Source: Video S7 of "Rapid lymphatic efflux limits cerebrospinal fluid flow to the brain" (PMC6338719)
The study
The authors infuse fluorescent tracers into the cerebrospinal fluid (CSF) of mice and follow where they go, comparing awake, anaesthetised and dead animals. They ask how CSF leaving the skull relates to tracer in the paravascular spaces, the spaces along blood vessels on and in the brain.

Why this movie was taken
It tests whether the way the animal is killed matters. A mouse received 2.5 µL of 200 µM P40D800, a near-infrared tracer, into the lateral ventricle of the opposite side. About 60 min later it was overdosed with ketamine/medetomidine and perfused through the heart with ice-cold PBS; filming followed perfusion. The single greyscale view shows one cortical hemisphere imaged through the skull with a fluorescence stereomicroscope at 20x; brighter means more tracer signal, over some tissue autofluorescence. One frame per 2.5 s; the printed clock (h:min:s) counts from the start of the video, 00:00:00 to 00:04:57. Scale bar 1000 µm. The exact mouse strain is not stated for this movie.

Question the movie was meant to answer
After perfusion, does the tracer distribution over the brain surface change or stay the same, and if it changes, where?

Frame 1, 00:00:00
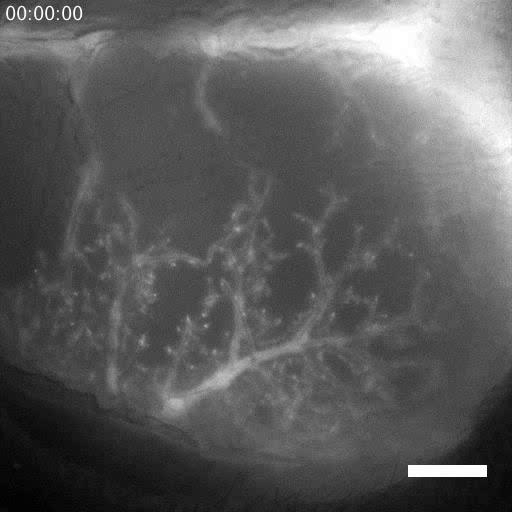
The system is the CSF compartment over one cortical hemisphere. In life, CSF made in the ventricles passes through the cisterns at the brain base and between brain regions, and much of it leaves the skull along nerves to lymphatic vessels. Some follows pial arteries in paravascular spaces, which continue around arterioles diving into cortex. Heartbeat, breathing and intracranial pressure influence this movement. Here the heart has stopped and PBS has replaced much of the blood, so signal along vessels probably lies mostly around them. The experiment asks whether tracer still redistributes without circulation, perhaps as pressures fall, vessels change calibre and outflow fails.

P40D800 has already reached the lateral cortex: it outlines a trunk and fanning branches that fit the middle cerebral artery, with bright dots beside them that are probably penetrating arterioles seen end-on. The trunk looks solid. In living mice of the same study, tracer forms two strands around a dark arterial lumen, with few such dots about an hour after infusion. Part of this pattern therefore probably arose around death or perfusion, perhaps as the artery constricted or emptied, although one frame cannot prove it. Tracer is brightest along the midline and at the curved, probably posterior, border, suggesting cisternal CSF or tracer along the dural sinuses. Between these, the medial cortex is mostly dim, and the arterial tips fade out short of it. This is the baseline.

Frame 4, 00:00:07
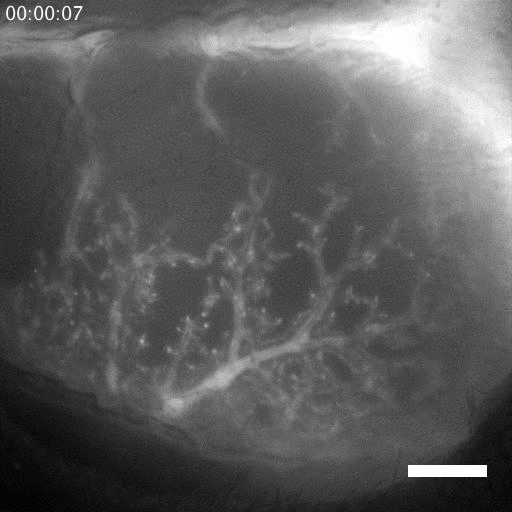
The paravascular tracer pattern holds steady over these seven seconds. P40D800 still outlines the same middle cerebral artery trunk and branches, the probable penetrating-arteriole dots keep their places, and the arterial tips end where they did, short of the dim medial cortex. Slightly crisper posterior branches and some shading at the lateral skull edge come without any advance of tracer, so they fit small focus or surface changes better than flow.

This weakly argues against a fast surge after perfusion. In living mice, particles beside pial arteries have been reported to travel roughly 20 µm per second, which would carry a front about 140 µm in this time, only just noticeable here. Diffusion of a polymer this large (probably about 40 kDa) would cover only tens of micrometres, so slow spread could go unseen. Steady signal also cannot exclude fluid moving through spaces already filled with tracer.

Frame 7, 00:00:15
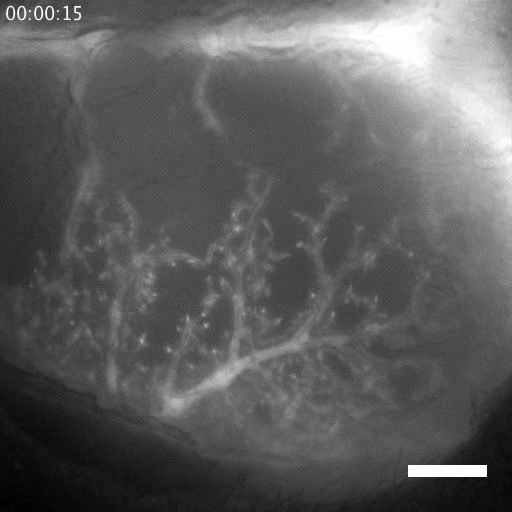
The paravascular tracer still holds its place. P40D800 marks the same middle cerebral artery trunk, branches and dots, and the arterial tips stop at the same points short of the dim medial cortex. Over the 15 s filmed so far, a front moving at the 20 µm per second cited earlier would have covered about 300 µm, which should be visible here. The case against a rapid advance is therefore stronger, though slower spread remains possible.

Faint loops among the posterior-lateral branches have become easier to see, while faint tracks near the bright posterior border have blurred. Because sharpness changes in opposite directions without the arterial tips advancing, changing optics at the skull surface probably explain this better than filling, but slow local filling of the loops is not excluded.

One branch linking neighbouring arterial trees shows parallel bright strands with a darker strip between them, consistent with tracer flanking a vessel rather than filling its lumen.

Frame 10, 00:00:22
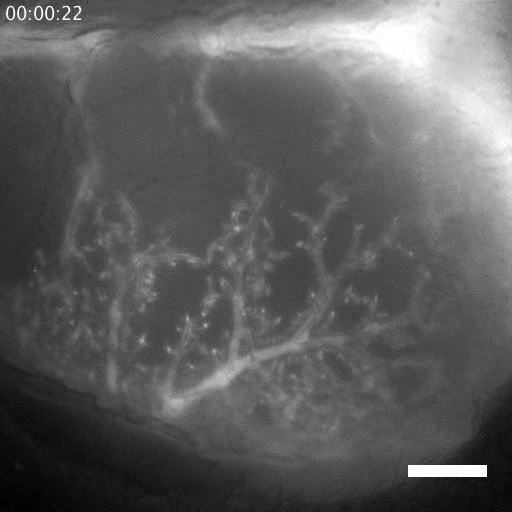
The paravascular tracer advances no front in this interval, although a slow gain may be starting within branches it already lines. P40D800 is a few percent brighter along the branch linking neighbouring arterial trees and at the most anterior arterial tips, while the main trunk stays level. Its medial tips have not crossed the dim gap of roughly half a millimetre that separates them from the nearest tracer-lined vessel descending from the midline. That vessel may be a bridging vein or a branch of another artery, and the gap lies where neighbouring vascular territories would meet.

The posterior-lateral loops changed too little over these seconds to tell slow filling from fluctuating optics.

With no heartbeat or breathing, the usual pulsatile forces on CSF are probably absent, and any remaining pressure differences are not driving a visible front. Twenty-two seconds is still too short to rule out gradual redistribution, which will need comparison over minutes.

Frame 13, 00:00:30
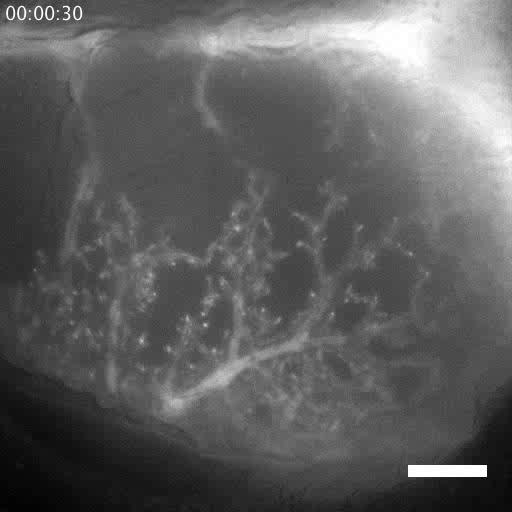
P40D800 is rising slowly in small arterial branches, still without an advancing front. The linking branch and the anterior arterial tips now stand about a tenth further above the surrounding cortex than when filming began, whereas the middle cerebral artery trunk has not changed. The midline band between the two vessels that descend from it is slightly brighter too. By now, a front at the living-mouse speed cited earlier would have travelled about 600 µm since filming began, enough to cross the gap between the arterial tips and the vessel descending from the midline. The gap remains dim, so any advance along this route must be much slower or absent.

The dots along the posterior branches look crisper and the faint posterior tracks patchier, but this appears abruptly across the whole field with blocky image compression, so it does not indicate tracer entering arterioles or leaving the tracks. The gradual gain in the branches began before that jump and is better evidence. Tracer is therefore probably seeping within spaces it already occupies, without a heartbeat to drive it.

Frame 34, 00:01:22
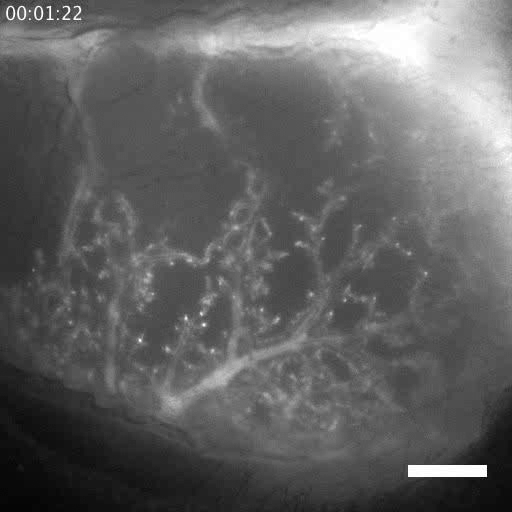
Small arterial branches and penetrating arterioles now visibly gain P40D800, while part of the larger arterial route loses it. The linking branch and the loops lateral to the trunk stand about a fifth further above surrounding cortex than at 00:00:30, and dots between the lateral branches are brighter and stay so. In the medial cortex, faint spots have emerged beside the vessel descending from the midline and along short tracks near the posterior border. The central arterial tip is clearer, but its gap to the midline vessel persists, so there is still no fast front. The midline band between the two descending vessels has also brightened by about a tenth.

The main trunk has not brightened, and the broad central branch ascending from it has dimmed by nearly a tenth, so the gain is distal. Several branches also resolve into paired strands, supporting tracer beside the vessels. Perhaps the space around the ascending branches is shrinking and displaces fluid outward, or arterioles that lost pressure narrow and make room for CSF; neither is measured here.

Slow focus drift could also sharpen dots, but it would not readily raise the total signal of whole branches. Continued brightening or spread would favour redistribution.

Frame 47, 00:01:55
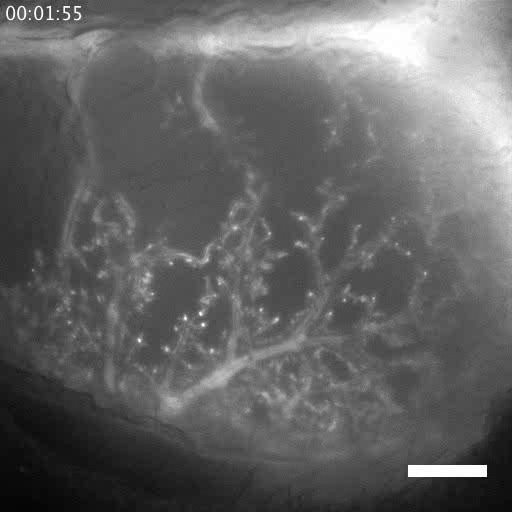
P40D800 continues to build up slowly in the paravascular spaces, now most noticeably in the medial cortex. The faint spots beside the vessel descending from the midline are more distinct, as are the short tracks near the posterior border. Weak signal also dots the formerly dark gap between that vessel and the central arterial tip, so the two territories are beginning to join, with no sharp front. The brightest lateral dots have largely held steady and the trunk has not brightened. This uneven gain, persisting through the interval, favours redistribution over focus drift alone, although focus probably still adds to the sharpness.

Tracer appears in discrete spots along branching paths rather than as a smooth halo, which suggests that vessel walls and their surrounding spaces guide it. The new side spots make the midline vessel more likely a branch of another artery, probably the anterior cerebral, than a bridging vein. Over two minutes, diffusion could account for roughly 100 µm of local spread, so slow bulk flow after death is plausible but not proven.

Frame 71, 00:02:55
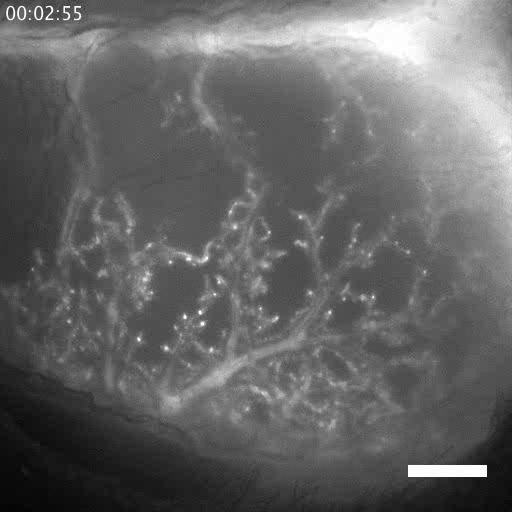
P40D800 is still accumulating around small vessels while the main trunk stays constant and the broad ascending branches lose signal. The linking branch and the loops lateral to the trunk each gain nearly a fifth above surrounding cortex within this minute, and the spots beside the midline vessel gain about a third. The loops now form bright beaded strands, and because their total signal rises as well as their sharpness, focus alone is a poor explanation. The central and anterior ascending branches dim by about a tenth and look more like paired strands, so tracer is probably shifting from these wider spaces toward smaller branches, although its path is not seen directly.

Near the posterior border, spots in the medial cortex are sharper and fall along two converging tracks. Because spots further along were already visible, this does not fit a simple front advancing inward from the cisternal signal. The inner fringe of that bright border is itself a few percent dimmer than a minute ago, so the reservoir is no longer quite constant.

The faint link between the midline vessel and the central middle cerebral artery tip looks slightly more continuous, but the posterior arterial tips have not advanced. Slow relaxation of pressure or vessel calibre, together with diffusion, could produce this pattern without a heartbeat, but the frames cannot separate them.

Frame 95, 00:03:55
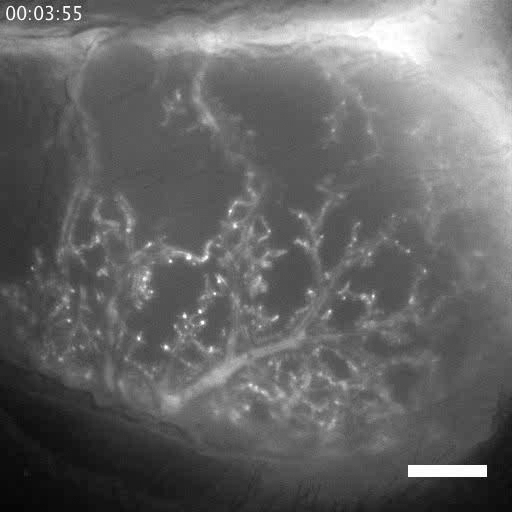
Tracer continues to build up in the small paravascular branches of the medial and lateral cortex, while the bright posterior reservoir fades. The spots beside the midline vessel gain about two fifths in this minute and now form a small branching cluster. The loops lateral to the trunk, the branches beside the central ascending artery and the far posterior branches each gain a tenth or more. The linking branch still brightens, but more slowly than before. P40D800 also outlines more of the posterior medial track near the midline border; the faint section from its lower dot to a bend is easier to trace here, although it is not measurably brighter. A dim gap of a few hundred micrometres still separates that bend from the nearest middle cerebral artery tip, which has not moved.

The inner fringe of the bright posterior border is now more than a tenth dimmer than at the start, while the midline band has brightened. Bleaching or fading illumination would not dim one and brighten the other, so cisternal or dural tracer is probably shifting or draining. The brightest core is saturated and cannot be judged.

The trunk has not brightened, and the earlier loss from the broad ascending branches has slowed. Slow redistribution without a heartbeat remains the better reading, by residual pressure differences, diffusion or both.

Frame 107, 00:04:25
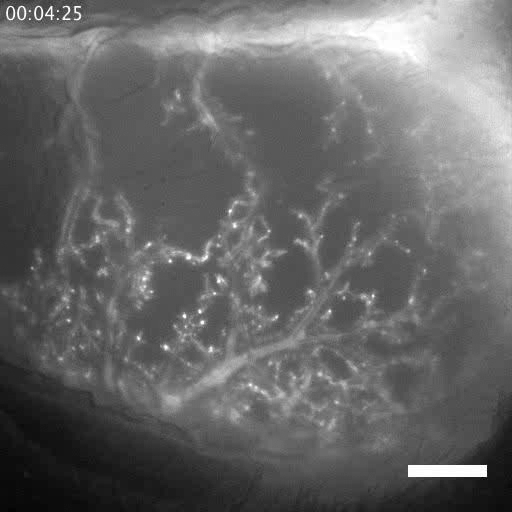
The paravascular tracer's redistribution is slowing in some branches but has not stopped. The linking branch gains only about two percent in this half minute and the anterior arterial tips are nearly level, so these paths approach a plateau. The cluster beside the midline vessel still gains nearly a tenth, and the loops lateral to the trunk about a twentieth. Regions of the same paravascular network are therefore reaching balance at different times.

Among the bright lateral dots, fine strands increasingly join neighbours into a small star-like network. This fits short surface arterioles feeding penetrating arterioles, with P40D800 lining both. The brightest dots themselves change little, so some of the clarity could come from sharper focus.

The posterior medial track has not become more continuous, its section toward the bend is a little fainter, and the posterior arterial tips still stop short of it.

The trunk is about as bright as before and the ascending branches have stopped dimming. The midline band still brightens slightly and the posterior fringe still fades slightly. Without a heartbeat, remaining pressure differences are probably small, leaving diffusion and slight fluid shifts, mainly within paths that already held tracer.

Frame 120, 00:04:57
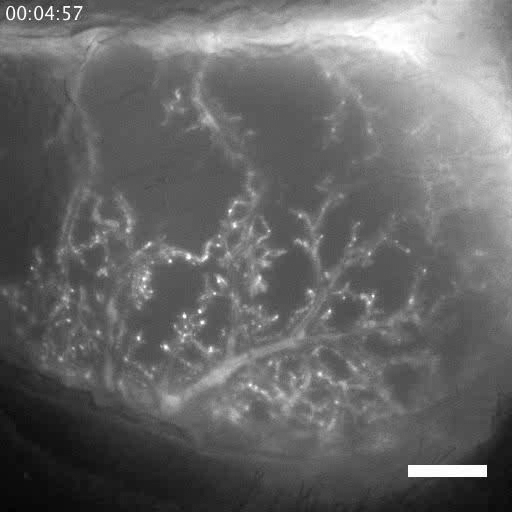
The paravascular tracer ends the movie with some branches at a plateau and others still gaining. The linking branch and anterior arterial tips no longer brighten. The cluster beside the midline vessel gains nearly another tenth in this half minute, the far posterior branches gain about a twentieth, and the path joining the midline vessel to the central arterial tip still rises. The posterior arterial tips still stop short of the medial track. Where the trunk forks, a fine beaded strand alongside it and paired strands on the ascending branch are clearer, consistent with tracer flanking vessels.

Over five minutes P40D800 roughly doubles, measured above surrounding cortex, in the linking branch, the anterior tips and the loops lateral to the trunk, and rises several-fold in the cluster beside the midline vessel. The trunk stays level, the central ascending branch loses about a third and the inner posterior fringe loses more than a tenth, while the midline band between the two descending vessels brightens by about two fifths. Focus sharpens slightly but is far too small a change to explain this. Redistribution without a heartbeat is therefore likely, through fading pressure differences, changing perivascular spaces or diffusion. The arterial pattern was already present at the first frame, so filling of the main routes came earlier, in life or around death and perfusion.

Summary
CSF tracer reaches the cortical surface along pial arteries and lies in paravascular spaces that continue around penetrating arterioles. Heartbeat and breathing normally stir this fluid, but here both had stopped and the vessels had been flushed. At 00:00:00 P40D800 already marked the middle cerebral artery tree as a solid trunk with dotted side branches. No front advanced, but by 00:00:30 small branches had gained about a tenth above surrounding cortex. By 00:01:22 dots and distal branches were visibly brighter, and spots were emerging beside the midline vessel. By 00:03:55 a branching cluster stood there and a faint path joined this vessel to the central arterial tip.

By 00:04:57 the linking branch, anterior tips and loops lateral to the trunk had roughly doubled. The trunk stayed level, the central ascending branch lost about a third of its signal and resolved into strands, and the inner fringe of the posterior reservoir lost more than a tenth, while the midline band brightened. Tracer therefore probably redistributed through falling pressure, changing perivascular spaces or diffusion. The linking branch levelled off after about four minutes, but medial and posterior branches were still gaining at the end.

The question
The tracer distribution changes after perfusion, within a largely preserved arterial pattern. P40D800 rises around distal middle cerebral artery branches, probable penetrating arterioles, the linking branch, the medial vessels and the midline band; the trunk does not gain, and ascending branches and the posterior fringe lose signal. Frames 00:00:00, 00:01:22, 00:03:55 and 00:04:57 show this best.

The movie answers partly. Focus and slight drift affect sharpness but cannot explain gains of this size. In another mouse of the study, overdosed but not described as perfused, the arterial lumen filled in and tracer spread to penetrating vessels from about one minute after the last breath. Cold perfusion therefore does not stop a similar spread, and part of it had probably happened before this film began. Without filming through perfusion in this animal, its own contribution remains unknown.

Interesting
1. Broad ascending branches dim into paired strands while smaller branches brighten. Rapid CSF inflow after stroke has been linked to constricting arteries that enlarge the perivascular space (PMC12175363), and perfusion-fixation shrinks that space about tenfold (PMC6242982). Here the spaces may first have enlarged and then shrunk, pushing tracer distally. I am fairly sure of the pattern, unsure of the cause. Two-photon imaging with labelled vessel walls could measure lumen, space and tracer together.

2. The midline vessel and central arterial tip become joined by a faint path across a gap of roughly half a millimetre. This could be a collateral artery between anterior and middle cerebral territories, with a shared paravascular route. I am fairly sure of the link, unsure of the vessel's identity. Arterial labelling and histology could identify it, and photobleaching one side would test exchange.

3. The linking branch and anterior tips level off after about four minutes while the medial cluster and far posterior branches keep gaining. Spaces may fill to balance locally at different times, rather than one driving force fading everywhere. I am fairly sure of the difference. Longer filming with intracranial pressure recording and tracers of different size would help separate pressure-driven flow from diffusion.

